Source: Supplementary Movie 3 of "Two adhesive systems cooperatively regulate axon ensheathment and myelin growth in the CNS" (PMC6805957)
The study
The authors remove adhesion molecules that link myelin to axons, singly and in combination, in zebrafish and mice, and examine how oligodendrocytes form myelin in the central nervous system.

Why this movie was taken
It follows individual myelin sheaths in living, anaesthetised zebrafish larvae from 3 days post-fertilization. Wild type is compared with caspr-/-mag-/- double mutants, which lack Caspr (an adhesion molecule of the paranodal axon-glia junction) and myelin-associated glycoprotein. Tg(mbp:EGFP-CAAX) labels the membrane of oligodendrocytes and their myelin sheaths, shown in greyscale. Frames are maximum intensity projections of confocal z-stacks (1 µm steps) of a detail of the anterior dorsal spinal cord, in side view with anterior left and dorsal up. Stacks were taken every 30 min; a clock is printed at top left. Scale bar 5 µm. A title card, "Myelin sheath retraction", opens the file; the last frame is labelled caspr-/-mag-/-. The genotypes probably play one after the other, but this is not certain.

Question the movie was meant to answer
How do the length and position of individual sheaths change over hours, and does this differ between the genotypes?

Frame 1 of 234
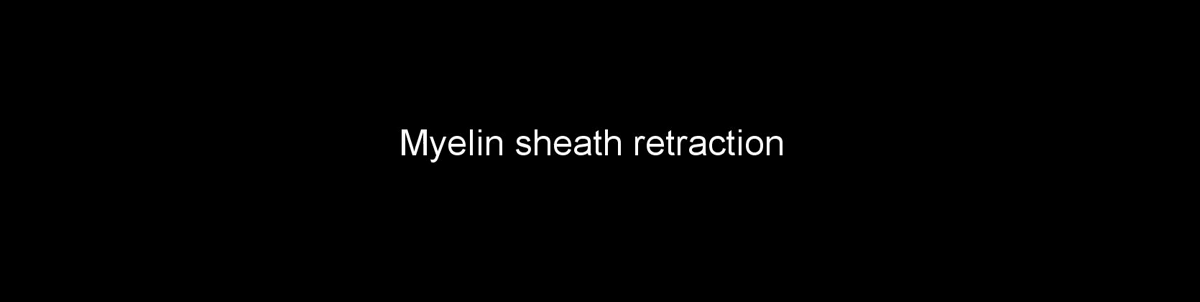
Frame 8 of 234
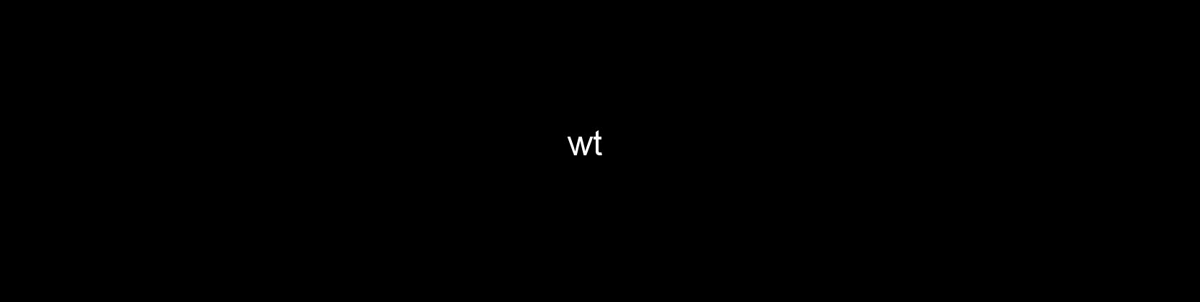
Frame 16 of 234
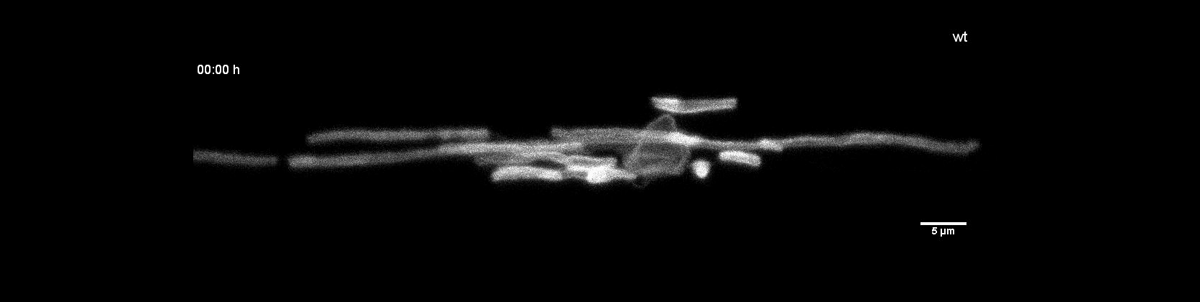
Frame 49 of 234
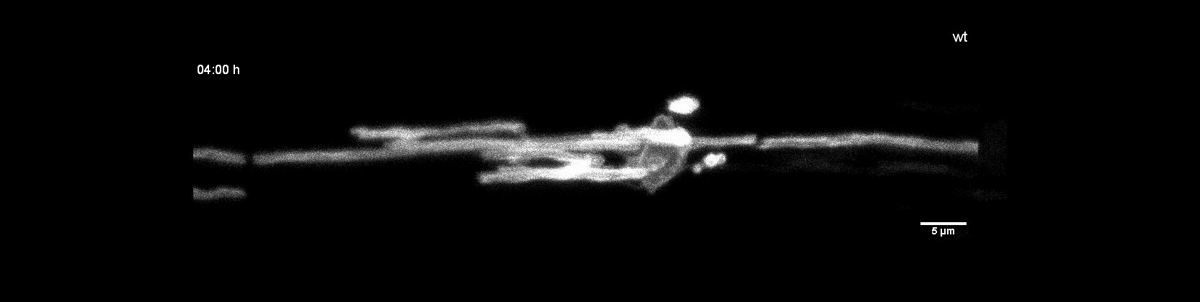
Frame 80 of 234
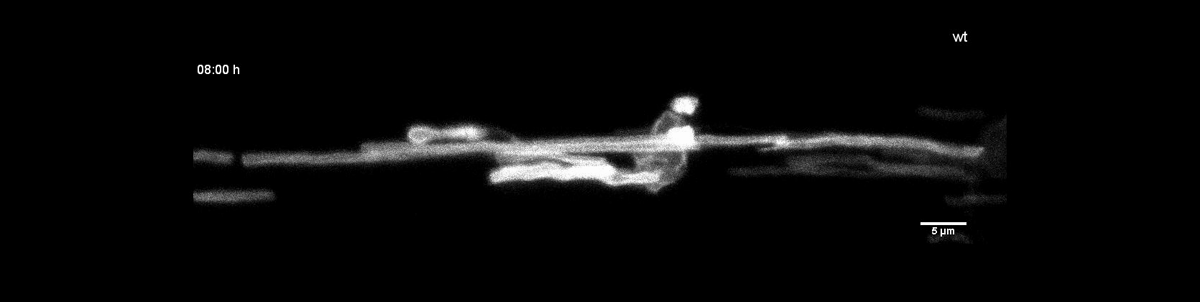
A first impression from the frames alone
A focal outfolding seems to appear on a sheath before its end retracts to about that place. Seen: at 3.5 h the dorsal anterior sheath bears a small bump about 6 µm inside its anterior tip while still near full length. By 4-4.5 h its anterior end lies about at the bump, and a hollow loop forms nearby by 5 h. The sheath over the soma also shows a bump by 3 h, and its anterior end reaches that place by about 4-4.5 h. Inference: local loosening or membrane outfolding may precede retraction and set where the first withdrawal stops. This would mean a retracting sheath fails at an internal weak point and not only at its end. Two sheaths at 30 min sampling make it suggestive only.

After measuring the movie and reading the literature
Myelin bumps do not mark where retraction stops
Small bumps do appear on two fish myelin sheaths around the time they shrink, but in both cases the shrinking end travels on past the bump, and bumps also come and go on a few sheaths that stay.

Oligodendrocytes in young zebrafish make more sheaths than they keep. The first reader saw a bump on two wild-type sheaths and proposed that an internal weak point forms before the end retracts and sets where it first stops.

First, what could not be tested. Sheaths overlap too much to count bumps on every stable and retracting sheath, there is no axon label, and stacks are 30 min apart. Whether a bump raises the chance of retraction is therefore unknown.

The bumps are there. On the dorsal anterior sheath the edge rises 0.7-0.8 µm at 3.5 h, about 6.5 µm from the tip, in one stack only. The over-soma bump is half as high and lasts three stacks.

The order holds in 1 of 2. The dorsal sheath was growing until 3.0 h and in the bump frame had already lost 2.4 µm, or 9% of its length, while the soma moved 0.1 px. The over-soma bump does come 0.5-1 h before its end moves clearly.

The stopping place fails in 2 of 2. The dorsal end was about 1.3 µm short of the bump at 4.0 h, about 1.5 µm past it at 4.5 h, and rested 2-3 µm past it from 5 to 6 h. The over-soma end was close to its bump at 4-4.5 h, as reported, but was far beyond it by 5.0 h. A pause shorter than 30 min cannot be excluded.

Three chosen sheaths carried bumps without collapsing there. One mutant sheath has a bump at 3.5 h and 5.5-7.0 h, then a smooth outline and equal or greater length. It was slightly shorter in bump frames, a weak trend that favours slack from shortening. A second mutant bump faded within an hour, though that sheath shortened late. A wild-type sheath in Movie 2 kept a smaller bump for hours, which may be a crossing process. Two of three controls are mutants, so they weaken the idea and do not settle it.

The likely reading is local slack in immature membrane, partly gathered by shortening in progress. This cause is inferred.

The paper shows this cell in Supplementary Fig. 3b at 0, 4 and 8 h and plots lengths, not bumps; Supplementary Fig. 2h is another experiment. In damaged myelin, swellings are known to persist or resolve without loss (PMC7618902). What is left is a small negative result from two sheaths.

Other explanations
1) Membrane gathered by a withdrawal already under way (about 45% for the dorsal sheath; overlaps the best explanation). For: simultaneous 2.4 µm shortening; bump-region signal rises 33.0k to 45.7k from 3.0 to 3.5 h; control 1 tends to be shorter in bump frames. Against: that region held 45-47k at 1.0-1.5 h without retraction, and the adjacent region rose too, so signal is not decisive; the bump is 6.5 µm from the tip; the over-soma bump starts before its end moves clearly. 2) Passing process or neighbouring membrane in projection (about 15%). For: maximum projection, dorsal bump in one stack only, no axon label, sheaths overlap over the soma. Against: the over-soma bump lasts 3 stacks and goes with its sheath. 3) Internal weak point that precedes retraction and sets its first stop (about 7%). For: over-soma timing and closeness of its end to the bump at 4-4.5 h. Against: 2 of 2 ends continue past; bumps on 3 sheaths that did not collapse there. A pause shorter than 30 min cannot be excluded. 4) Drift, compression or noise (under 3%): 0.1 px soma drift at 3.0-3.5 h and a rise several times the edge residual.

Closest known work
Nearest: PMC7618902 (opened): in zebrafish and rodent demyelination models, live imaging shows myelin swellings that grow, persist or resolve and do not always lead to loss. Same: focal sheath swelling with variable fate. Differs: induced damage; no test of where a retracting end stops. Left as new: only 2 developmental wild-type examples in which the retracting end passes a bump, a small negative result. PMC6912162 (opened): sheaths retract from axons and cell bodies in development; no swelling passages found. PMC7523326 (opened): developmental growth and pruning, 3 h apart; no bump. PMC10198724 (opened): repeated ensheathment and loss; no bump-before-loss in passages read. PMC6344079 and PMC4978525 (abstracts only): septin/anillin and myelin outfoldings. Calcium patterns tied to retraction were only seen cited, not opened.

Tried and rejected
Edge tracing without limits merged neighbouring sheaths and gave false right ends; replaced by a step detector. Mutant control window ending at x=150 risked clipping; repeated to x=175 at three thresholds; a marginal 3-4 px rise at 0.5 h then appears in it, threshold dependent. Integrated signal as a test of displaced membrane was indecisive. Whole-frame registration mixed drift with sheath growth. Movie 2 sheath retention is by eye, since its trace filled the whole window. A formal rate of bumps was not attempted; controls are chosen examples.

